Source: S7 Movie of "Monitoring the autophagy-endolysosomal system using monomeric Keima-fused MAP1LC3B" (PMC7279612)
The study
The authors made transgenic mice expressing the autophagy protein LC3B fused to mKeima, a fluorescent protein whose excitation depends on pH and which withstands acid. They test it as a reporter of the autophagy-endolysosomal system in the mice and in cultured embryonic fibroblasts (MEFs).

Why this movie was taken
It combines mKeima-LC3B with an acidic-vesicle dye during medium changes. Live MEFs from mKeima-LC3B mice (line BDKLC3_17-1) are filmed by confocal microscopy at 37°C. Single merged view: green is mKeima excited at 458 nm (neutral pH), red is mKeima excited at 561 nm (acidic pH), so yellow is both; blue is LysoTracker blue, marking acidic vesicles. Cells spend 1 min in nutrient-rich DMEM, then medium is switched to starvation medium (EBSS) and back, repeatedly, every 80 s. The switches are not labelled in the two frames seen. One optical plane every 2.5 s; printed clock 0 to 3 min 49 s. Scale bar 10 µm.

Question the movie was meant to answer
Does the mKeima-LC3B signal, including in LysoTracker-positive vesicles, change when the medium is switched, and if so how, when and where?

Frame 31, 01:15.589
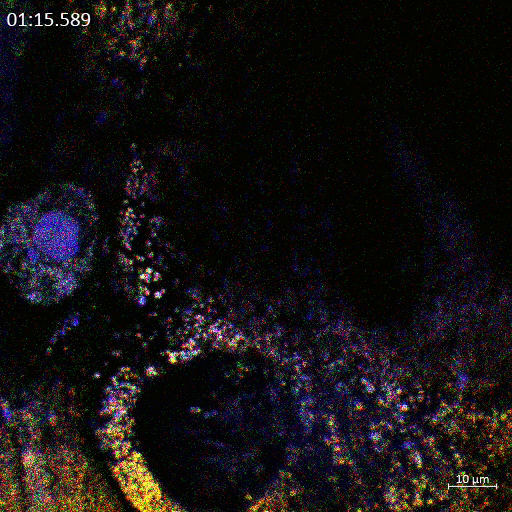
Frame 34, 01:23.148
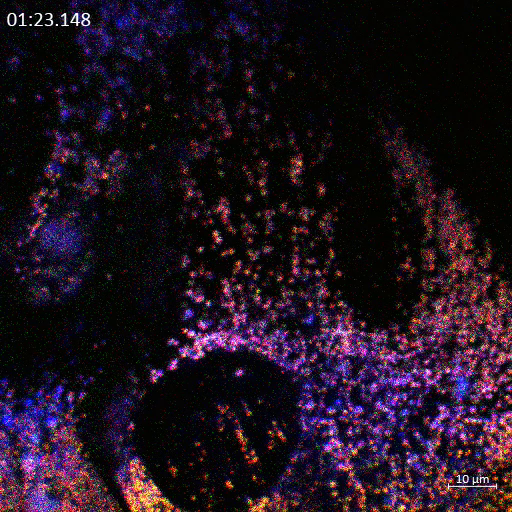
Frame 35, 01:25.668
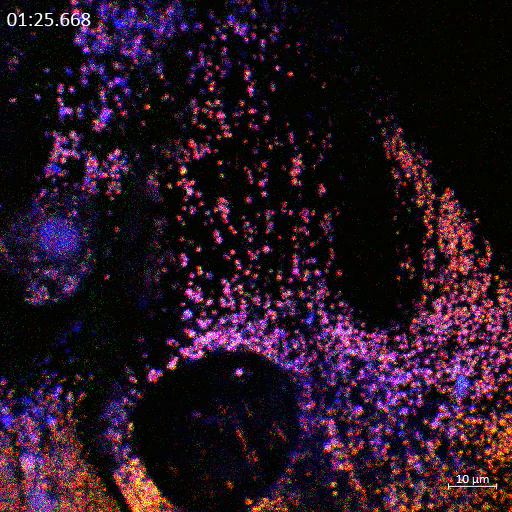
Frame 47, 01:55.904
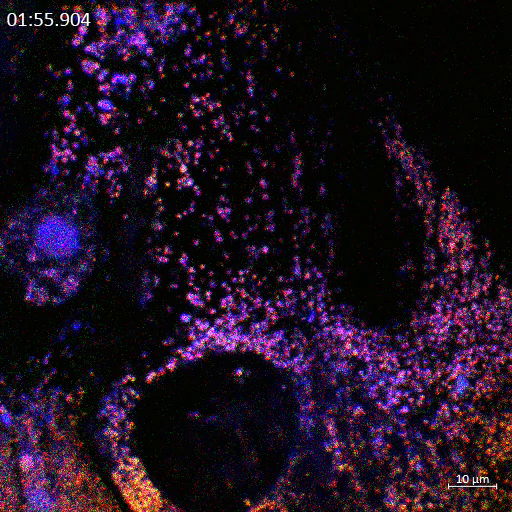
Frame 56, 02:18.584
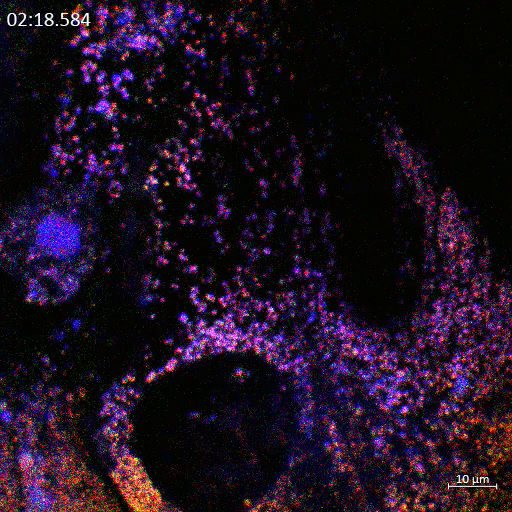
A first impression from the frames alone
Existing mKeima-LC3B compartments flip pH within seconds and reverse, too fast for autophagosome turnover. Seen: the same puncta layout turns strongly toward 561-nm excitation between about 01:15 and 01:25, holds to 02:31, then returns to a 458-leaning mix by 02:36. Jolts without an apparent new medium leave the ratio alone. Known: making autophagosomes and mTORC1-dependent tuning take minutes or longer. Inference: this is an ion, CO2/bicarbonate or weak-base effect. Removing and restoring ammonium (an ammonium-prepulse effect) could acidify and re-alkalinize cytosol and lumens together, without nutrient signalling. If so, short-term Keima shifts after a medium change should not be read as autophagic flux.

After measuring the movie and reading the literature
Whole-cell acid-signal flip on starvation-medium swap
Swapping rich medium for starvation medium turns an acid-sensing signal "acidic" within seconds, and swapping back reverses it as fast; the paper already reports this for vesicles, and we find that the signal between vesicles flips just as much, while the cause stays untested.

Not tested here: medium pH, CO2 and ammonium, any ATG-deficient or LC3-free control, and the chloroquine-to-chloroquine movie (S16), which the movie limit kept closed. The cause therefore stays open.

Seen: mouse fibroblasts carrying mKeima-LC3B, an acid-sensing reporter, were moved from rich medium to EBSS and back. The field ratio is steady at 1.15, rises from frame 31 to 1.9 by frame 35, stays there to frame 61, then drops to 0.96 and 0.87 in frames 63 and 64. At the same positions 97% of 869 spots rose, and 98% of 790 did not rise on return, most falling. Jolts without new medium leave the ratio alone, the two channels move in opposite directions, and the background moves by about one grey level. The flip repeats in 3 of 3 other swap movies and is small and brief in 2 of 2 same-medium controls. The first reader's observation is right.

It is also published. Figs 7-9, S4 and S5 show or plot it, and the authors already say it is too fast for fusion-based maturation. They infer a nutrient-controlled change inside vesicles; a reviewer suspected an artefact, and they conceded that the mechanism was unexplained.

What my measurements add concerns place. The signal between puncta rises on EBSS in 42 of 42 image blocks here, 50 of 50 in S4 and 50 of 51 in S11, with median folds of 1.95, 1.43 and 1.28 against 1.93, 1.38 and 1.36 for puncta. In this movie and S4 the fold does not shrink with distance from puncta, as an inert cytosol lit by blur should. In the Airyscan movie, both pools reverse within about 0.9 s, one event. This favours a whole-cell acid-base transient (inference).

Against it: S11 diffuse folds are smaller than spot folds in 34 of 51 blocks; chloroquine also lowers the diffuse ratio, so that pool may hold unresolved vesicles; near puncta in this movie the two ratios are identical, as blur would give; and the authors report no response between two chloroquine media and larger shifts on the inner vesicle side.

Ammonium removal is plausible: glutamine-derived ammonium shifts LC3-compartment pH within a minute (PMC9819001), and NH4Cl removal acidifies cytoplasm elsewhere. Bicarbonate or CO2 is about equally credible. The movie cannot choose. "Too fast for turnover" is supported and already published; "without nutrient signalling" is not shown.

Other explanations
1. Authors' model: lumen pH set by amino-acid-sensitive V-ATPase or an unknown deacidifier.
- For: CQ suppression; inner side said to shift more.
- Against: non-punctate signal shifts in 142 of 143 blocks; reversal in about 1 s, hard for pump regulation without a large proton leak (inference).
- About 0.25.

2. Ammonium prepulse (first reader).
- For: DMEM+CQ>DMEM stays low while DMEM+CQ>EBSS jumps; NH4Cl removal rapidly acidifies cytoplasm in other cells; glutamine raises LC3-compartment pH within 1 min.
- Against: ammonium not measured; that glutamine work blames cellular glutaminolysis, not carry-over in medium; CQ-to-CQ non-response unexplained.
- About 0.35.

3. CO2/bicarbonate or external pH.
- For: EBSS has 26.2 mM bicarbonate, standard DMEM about 44 mM (established knowledge, batch not stated).
- Against: authors' CQ-to-CQ non-response, unless the ratio sits at its alkaline floor (inference).
- About 0.3.

4. Optical or medium artefact.
- Against: opposite channel changes, about 1 level of background change, neutral jolts; fixed cells in EBSS show no comparable red shift by eye (S3G).
- About 0.05.

5. Blur from puncta explains the diffuse flip.
- For: equal ratios near puncta in S7; S11 decline.
- Against: fold flat with distance in S7 and S4; after 60 min in EBSS diffuse is 0.74 beside spots at 2.06 (S2).
- This affects the diffuse claim only; about 0.3.

6. New autophagosomes or fusion: excluded for the fast step by same-spot kinetics.

7. Bleaching as cause of the overshoot: unlikely; S1 ratio stable over 300 frames.

Numbers 2 and 3 add up to 0.65 as passive causes.

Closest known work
PMC7279612 (source; opened): same phenomenon and kinetics, read as intraluminal and nutritional. Left as new: non-punctate signal flips equally.

PMC9819001 (nearest other paper; opened, passages): in MEFs, adding 4 mM glutamine turns pHluorin-mKate2-LC3 puncta from orange to yellow within 1 min; glutamine raises lysosomal pH through ammonium from glutaminase. Same: fast, medium-driven pH shift in LC3 compartments, weak-base cause. Differs: minute scale, lysosome-centred, no EBSS/DMEM swap in seconds, no non-punctate test in passages read.

PMC5414667 (opened, passages): NH4Cl addition and removal rapidly alkalinise then acidify cytoplasm of astrocytes and endothelial cells; no Keima or LC3.

PMC5954193 (opened, passages): amino-acid starvation raises LysoTracker independently of ULK1/autophagy at 2 h.

PMC10068769 (opened, passages): bicarbonate buffers and THAM do not raise lysosomal pH, NH4Cl and hydroxychloroquine do. This weighs mildly against a bicarbonate effect on lysosomes.

PMC3126813 (search only, not opened): pH regulates mTORC1.

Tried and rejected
- Jolts and defocus: ratio unchanged.
- Fresh versus used medium: no lasting shift.
- Medium autofluorescence: about 1 level.
- Bleaching within a medium: ratio steady.
- A green body in S4 looked inert by eye but measures 0.67 > 0.90 > 0.46.
- Airyscan hint that puncta redden before the diffuse signal (f60-62): 1.45, 0.98, 1.32, noisy and affected by motion; it would favour the authors if real, not claimed.
- LysoTracker blue rose about 15 levels on spots with EBSS, against the authors' statement of no change; bleed-through untested.
- Blur test by distance and by block: passed in S7 and S4, weaker in S11.
- S16 and S5: not opened, limit reached.

